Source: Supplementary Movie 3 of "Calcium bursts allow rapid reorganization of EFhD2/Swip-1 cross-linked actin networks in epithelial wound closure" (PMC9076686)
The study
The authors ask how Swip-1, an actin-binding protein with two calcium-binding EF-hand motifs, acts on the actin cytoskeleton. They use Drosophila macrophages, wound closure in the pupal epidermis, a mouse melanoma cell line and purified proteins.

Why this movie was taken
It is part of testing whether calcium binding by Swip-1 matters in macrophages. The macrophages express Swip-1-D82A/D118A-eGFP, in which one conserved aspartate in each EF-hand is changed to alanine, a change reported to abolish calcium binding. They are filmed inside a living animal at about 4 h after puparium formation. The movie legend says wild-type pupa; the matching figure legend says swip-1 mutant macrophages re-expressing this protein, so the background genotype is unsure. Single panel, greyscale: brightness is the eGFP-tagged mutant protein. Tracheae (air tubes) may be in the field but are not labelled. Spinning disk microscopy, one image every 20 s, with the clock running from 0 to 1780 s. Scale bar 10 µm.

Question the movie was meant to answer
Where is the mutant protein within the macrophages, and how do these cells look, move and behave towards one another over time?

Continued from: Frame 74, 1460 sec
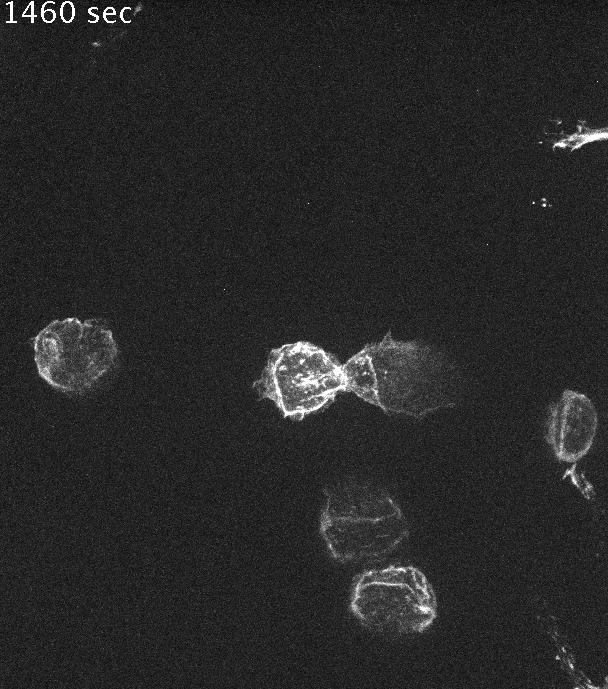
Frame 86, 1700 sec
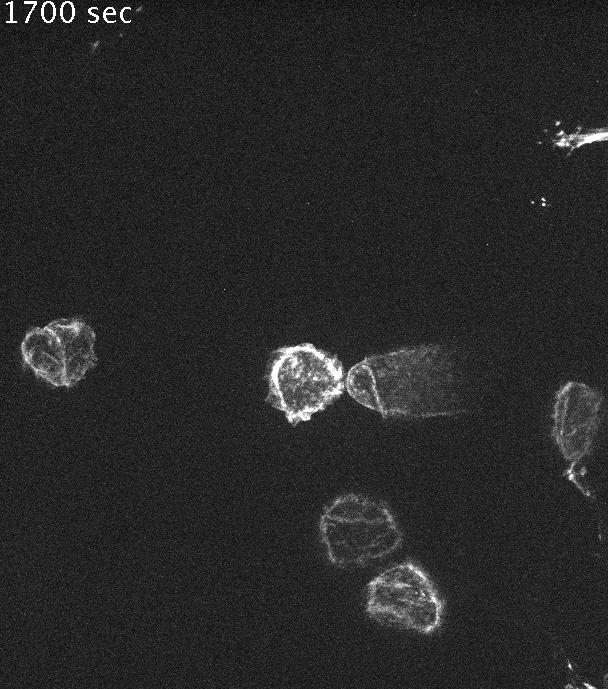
The central pair's contact weakens again and begins to open, so the adhesion lasts minutes but not indefinitely. The left-hand cell first tapers, its lines converging on the contact until about 1580 s. It then rounds up with spikes around most of its rim, while its partner's pointed end becomes a smooth dome, and by 1700 s a narrow, still incomplete cleft runs between the two margins. Neither cell recoils, so gradual weakening of adhesion fits better than active repulsion. The partner keeps its diffuse lamella on the far side, where the calcium-blind protein is much fainter than at the domed rear.

The pointed cell shifts about 3 µm as an internal line lengthens across it, ending in a notch between two lobes. A deep fold is likeliest; no separation shows division. The cell below the pair replaces its diffuse front with a closed rim, probably withdrawing its lamella, and the lowest cell breaks up its arc while retracting one side by about 3 µm.

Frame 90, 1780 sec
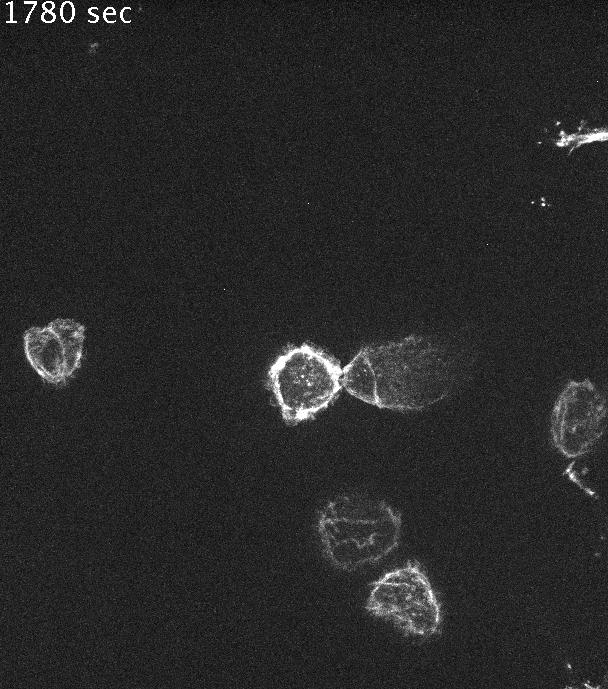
The central pair parts briefly and joins again. The cleft between them deepens at 1720–1740 s, to somewhat under 1 µm, then closes. The right-hand cell's dome sharpens into a cone that meets a small bright corner of its partner by 1780 s, suggesting renewed adhesion under tension, though a hidden tether could have guided it. Its straight line persists as its far lamella loses its straight, spiky margins and rounds up, probably by partial withdrawal.

The pointed cell draws in one side by about 2–3 µm and its fold curves into a loop; its lobes stay joined, so contraction still fits better than division. The cell below the pair reopens a diffuse upper margin, so its lamella withdrawal was temporary, and a crooked line appears inside it.

The calcium-blind protein therefore still reaches the cortex, but at the end it is densest on the left-hand cell's contracted, spiky rim and faint in its partner's lamella. Its carriers protrude, contract and contact repeatedly. Unmutated Swip-1 in the companion movie fills protruding sheets more evenly, so reaching the cortex is not the same as normal lamellipodial placement.

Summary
Macrophages crawl by protruding a front, adhering, and contracting the rear, and these cells do all of this while carrying a Swip-1 that should not bind calcium. From 0 s the protein marks the cell cortex and internal lines. One cell detaches from the central group by 40 s, rounds, repolarises by 180 s and migrates until about 700 s at roughly 2 µm/min. The pointed cell opens a lamella and moves roughly 30 µm by 1780 s, in bouts of rear retraction and frontal advance. The upper right cell crawls out of view by about 1360 s. The central pair come into contact at about 120–200 s and pull out into a narrow neck. Near 840 s a faint fringe still bridges them; they part clearly at 1000–1060 s, rejoin by about 1100 s, part slightly at 1700–1740 s and meet again by 1780 s. Loosely held cells jump 7–14 µm around 640 s, probably carried by haemolymph, and the tissue on the right rocks back and forth by 4–5 µm between 700 and 860 s. Neither counts as crawling.

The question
Partly answered. The mutant protein lies along the cell rim, on smooth rears and contacts, with sharp internal lines and weaker speckles (0, 340, 980, 1780 s). Calcium binding is therefore probably not needed to reach the cortex, although any endogenous Swip-1 could help recruit it. Lamellipodial placement looks abnormal: edges about to protrude carry only about 0.6 times the signal of edges about to retract, whereas in the companion movie of unmutated Swip-1 the two are nearly equal and broad sheets are filled. This fits the authors' legend, which says calcium binding is required for localization and function, but part of the difference could come from fronts leaving the focal plane. Carriers spread, polarise, crawl, contract and touch repeatedly. In the authors' companion tracks, swip-1 mutant cells mostly move at about 3–5.5 µm/min, those given normal Swip-1 at about 2–3.5, and those given this mutant at about 0.5–2, so the mutant does not simply act like absent Swip-1. Cross-links that calcium cannot loosen might slow cells. The same mutant substantially restores secretion in swip-1 mutant salivary glands [PMC10038153]. One movie of uncertain genotype cannot settle rescue.

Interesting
First, the central pair repeatedly loses and regains one narrow contact, with lines converging on it. Embryonic haemocytes in collision build a tense actin fibre across a transient adhesion and then retract within a few minutes [PMC4398973]; this pair holds on for more than ten minutes before first parting. Over-stable cross-links are a guess, as is a hidden membrane tether that guides rejoining. I am confident of the sequence, not the cause. A membrane marker with fast z-stacks would show a tether, and laser cutting would test tension.

Second, the internal lines persist for minutes, break and reform; in the left-hand cell of the pair they give way to a thick, spiky rim by 1780 s. They may be membrane folds, actin arcs or bundles, perhaps of several kinds. Cells with unmutated Swip-1 show bright internal lines too, so they are not peculiar to the mutant. Imaging Swip-1 with membrane, F-actin and myosin markers in three dimensions would separate them.

Third, several cells cover less area at 1780 s than early on: the pointed cell loses nearly half and the left-hand cell of the pair about a third, while its partner stays spread. Rising contractility, weaker adhesion, light damage or tilting could explain this. I am moderately sure of the smaller area, not its cause. Volume measurements, lower light and wild-type Swip-1 controls would help.

